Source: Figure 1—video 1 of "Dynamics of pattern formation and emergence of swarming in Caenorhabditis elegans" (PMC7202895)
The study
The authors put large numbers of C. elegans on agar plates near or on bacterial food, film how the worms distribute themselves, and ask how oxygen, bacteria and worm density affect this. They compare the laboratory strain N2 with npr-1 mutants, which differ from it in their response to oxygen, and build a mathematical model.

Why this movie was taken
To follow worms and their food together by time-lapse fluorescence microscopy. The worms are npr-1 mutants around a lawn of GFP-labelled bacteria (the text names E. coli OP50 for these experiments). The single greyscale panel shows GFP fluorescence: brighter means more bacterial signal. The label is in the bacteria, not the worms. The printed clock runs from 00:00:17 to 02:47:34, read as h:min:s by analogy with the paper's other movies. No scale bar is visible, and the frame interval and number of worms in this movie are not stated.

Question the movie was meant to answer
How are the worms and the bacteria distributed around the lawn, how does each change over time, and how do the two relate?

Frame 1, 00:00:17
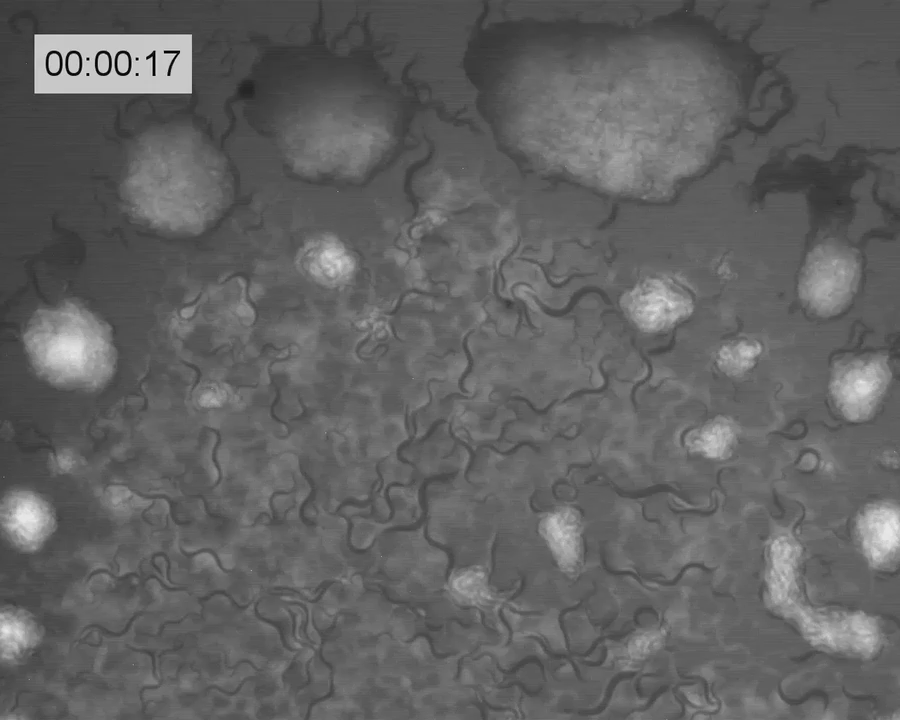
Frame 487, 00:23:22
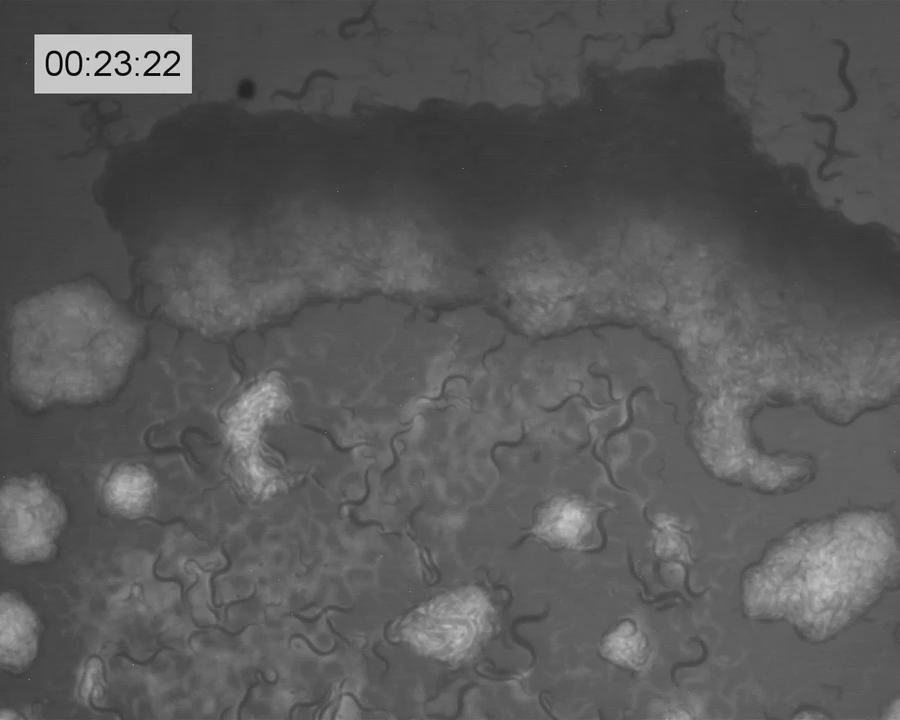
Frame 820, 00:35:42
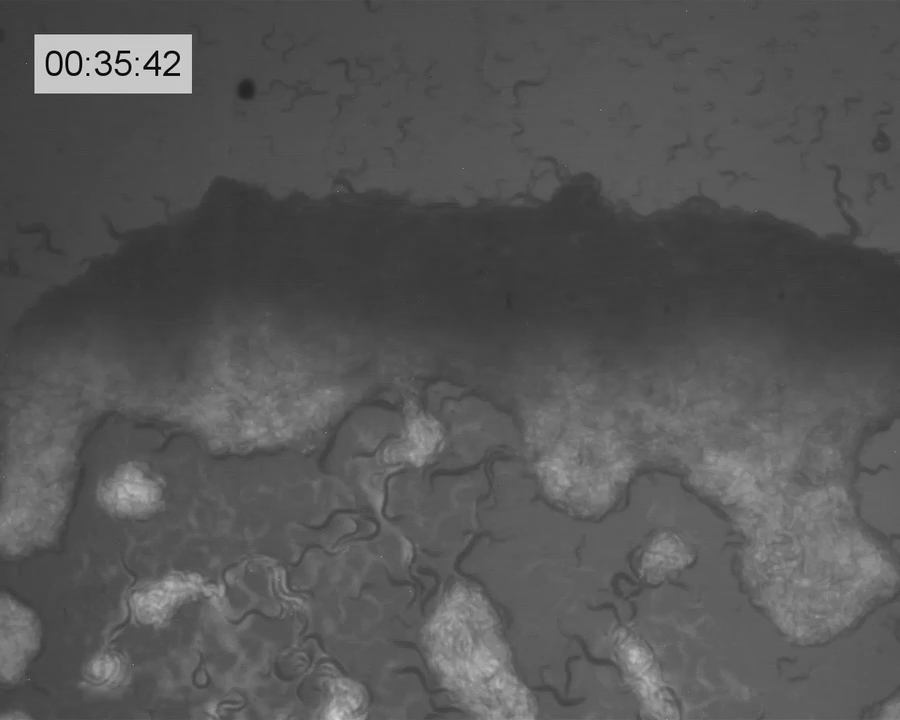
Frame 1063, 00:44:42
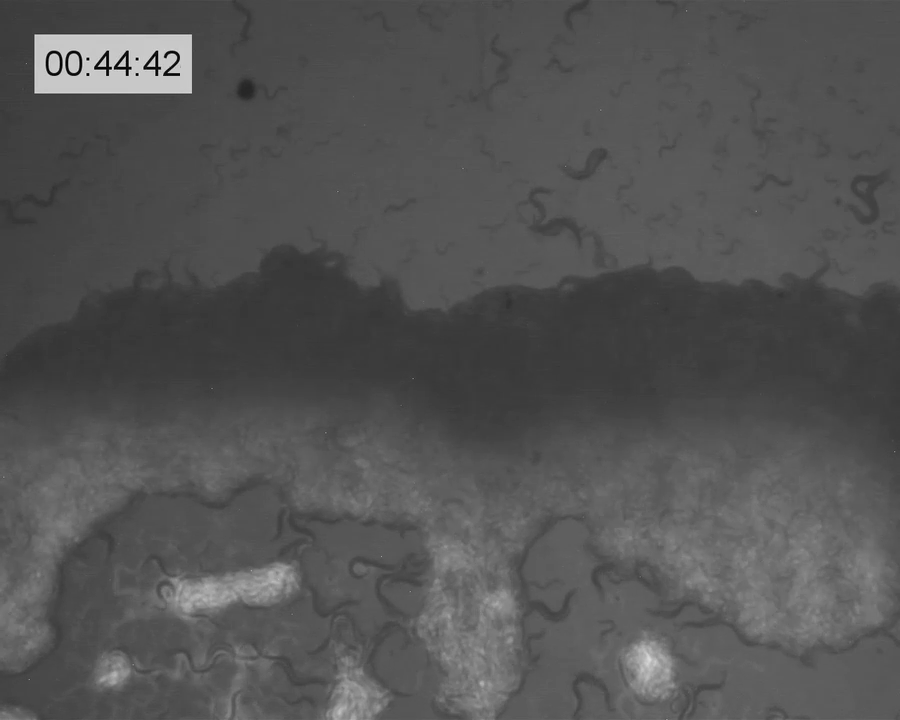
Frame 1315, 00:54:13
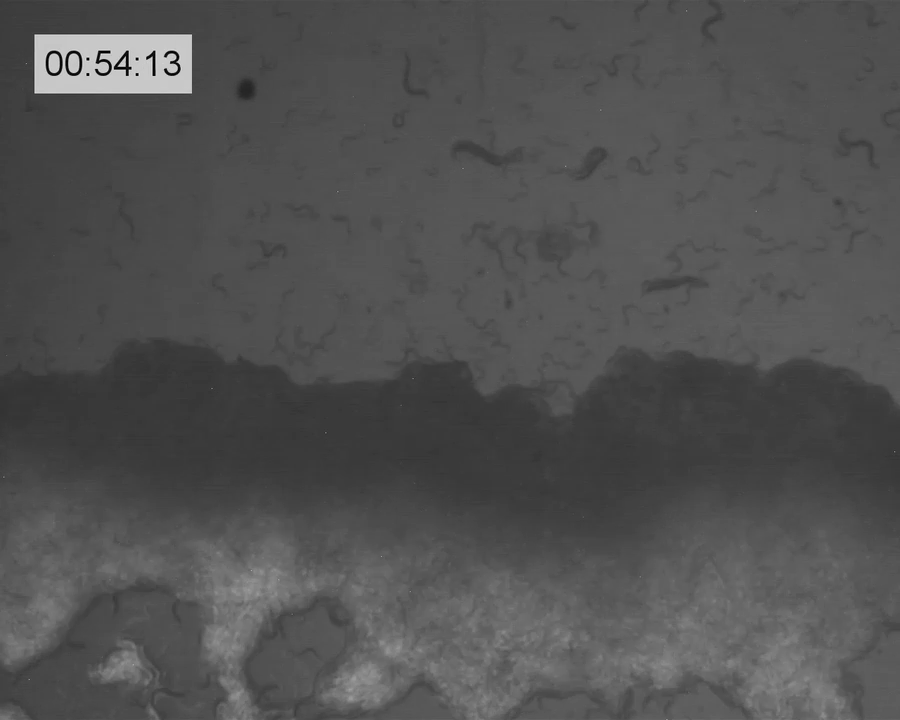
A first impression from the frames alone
A food gradient and front extension come before the rear starts to withdraw. Seen: at 00:00:17 the largest mass is GFP-bright almost throughout, with only a thin GFP-poor cap. By frame 125 it has a deep GFP-poor zone on the side away from the lawn and an arm reaching into the lawn. Its far edge stays at nearly the same distance from the fixed dark plate mark in frames 1, 125 and 249. That edge withdraws clearly only around frames 373-487, then keeps going by 622. Inference: travel may begin in steps, with local depletion polarising the mass, the food-side edge extending, and the starved edge letting go about ten minutes later. The notes describe the moving band but not this order at onset. A delay would point to a hunger or food-memory timer in rear worms, rather than a crowd simply sliding toward food.

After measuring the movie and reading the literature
Worm swarm's food gradient forms before rear withdraws
In two of three large worm clusters on one plate, bacterial glow clearly fades on the far side before the far edge draws in toward the food, an order the source paper already states as gradient first, then movement.

What could not be tested comes first. No single worm was tracked and arriving worms were not counted, so the proposed hunger timer is untested. The largest cluster's far edge is outside the picture from about 6-7 to 14 minutes. The clock skips about five minutes just as its gradient appears.

Dense npr-1 worms gather beside a glowing bacterial lawn and draw bacteria into their clusters. The first reader proposed that the far side loses food, the near side reaches out, and the far edge lets go about ten minutes later.

The order holds in 2 of 3 large clusters on this one plate. In all 7 strips measured across those two, the GFP edge moved inward before the rear edge lastingly withdrew, at every threshold tried. The third cluster is mixed: in one of its three strips the two coincide or the rear leads. Agar brightness and the plate mark are stable, so bleaching and drift are not the cause. GFP also fell at fixed places inside the largest cluster.

Several details went against the reader. The largest cluster's rear first moved outward. The arm is fusion with a bright cluster already there, in 3 of 3 clusters. Rear withdrawal was staggered from 11.0 to 22.2 minutes between strips. The middle cluster's rear moved, paused and moved again, starting soon after its fusion. Rear and food edge later ran at the same speed at 21-26 minutes only in the largest cluster.

Recruitment is directly visible. The right cluster's dark cap begins as a GFP-free clump of worms that joins it, and in the N2 movie, Video 2, a dark cap precedes any gradient. Video 2 shows the same order by eye, but its rear also leaves the picture and the threshold measurement there was erratic. Recruitment and fusion can therefore explain part of the cap and part of the delay.

The source paper already states the main point: consumption creates a gradient, and 'following the formation of a gradient, large aggregate gains motility'; the gradient 'leads to the initiation of forward motility'. It shows faster worms toward the back and a gradual rise in swarm velocity. Ding et al. 2019 had already linked the onset of cluster movement to local food depletion. What remains is separate timing of the food edge and the rear edge, from one plate with a partly hidden rear. It is a modest detail of a known process.

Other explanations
1. Recruitment of GFP-free worms to the far side makes part of the dark cap and holds the rear out. For: in the right mass the cap in frames 1-41 is a dark GFP-free clump that merges with the bright part; the largest mass's rear moves outward as its cap appears; in Video 2 a cap of arriving worms precedes any internal gradient. Against: GFP also falls at fixed interior positions. About 75% as a contributor, about 18% as the main cause. Arriving worms were not counted.
2. Hunger or food-memory timer in rear worms. Untested: no worm was tracked. Against a simple timer: onsets range from 11.0 to 22.2 min between strips and the middle mass moves, pauses and moves. Not excluded, because the start of depletion is unfilmed in two masses and falls near the clock jump in the third. About 6%.
3. A fixed critical depth of GFP-poor zone. Against: 84 to 175 px at onset; largest-mass baselines are clipped. About 8%.
4. Fusion pulls the mass forward. For: the middle mass's rear starts about 0.5-1.5 min after fusion, and the right mass's x800 strip (9.9-12.2 min) is close to its fusion at about 12-13 min. Against: most of the largest mass's rear moved 8 min or more after its fusion. About 20% as a contributor.
5. Bleaching, drift or illumination: excluded by stable agar and mark.

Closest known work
Nearest: PMC7202895 (source paper, opened): same order and mechanism, stated outright. Left as new: only the separate timing of GFP edge and rear edge, its stagger between strips, and the middle mass's pause, from one plate.
PMC6522220 (Ding et al. 2019, opened by passages): npr-1 clusters are stable, then swarm; onset 'appears to coincide with local food depletion'; model needs only food depletion added. Differs: tens to a few hundred worms and, in the passages read, no image of food inside the cluster.
PMC13252393 (2026 preprint, opened by passages): consumption wave of thousands of worms, with active food chemotaxis at the front; no measured onset lag in the passages read.
PMC12665682 (review): seen in search only, not opened.

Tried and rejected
Bleaching, exposure change and stage drift (rejected). A common onset time (rejected: 11.0 to 22.2 min across the 7 strips). A fixed critical GFP-poor depth: two masses suggested about 105-115 px, strips gave 84-175 px. The arm as an extension of the front (rejected in 3 of 3 masses). The order in the right mass: tested and mixed. General locking of rear and GFP-edge speeds: not general. Video 1 as a GFP replicate (no GFP). Threshold detection in Video 2: erratic. A check stopped on missing values at threshold 9 for strip b600; rerun completed in a check. Not run: single-worm tracking and counting of arriving worms, which the timer and recruitment ideas need.

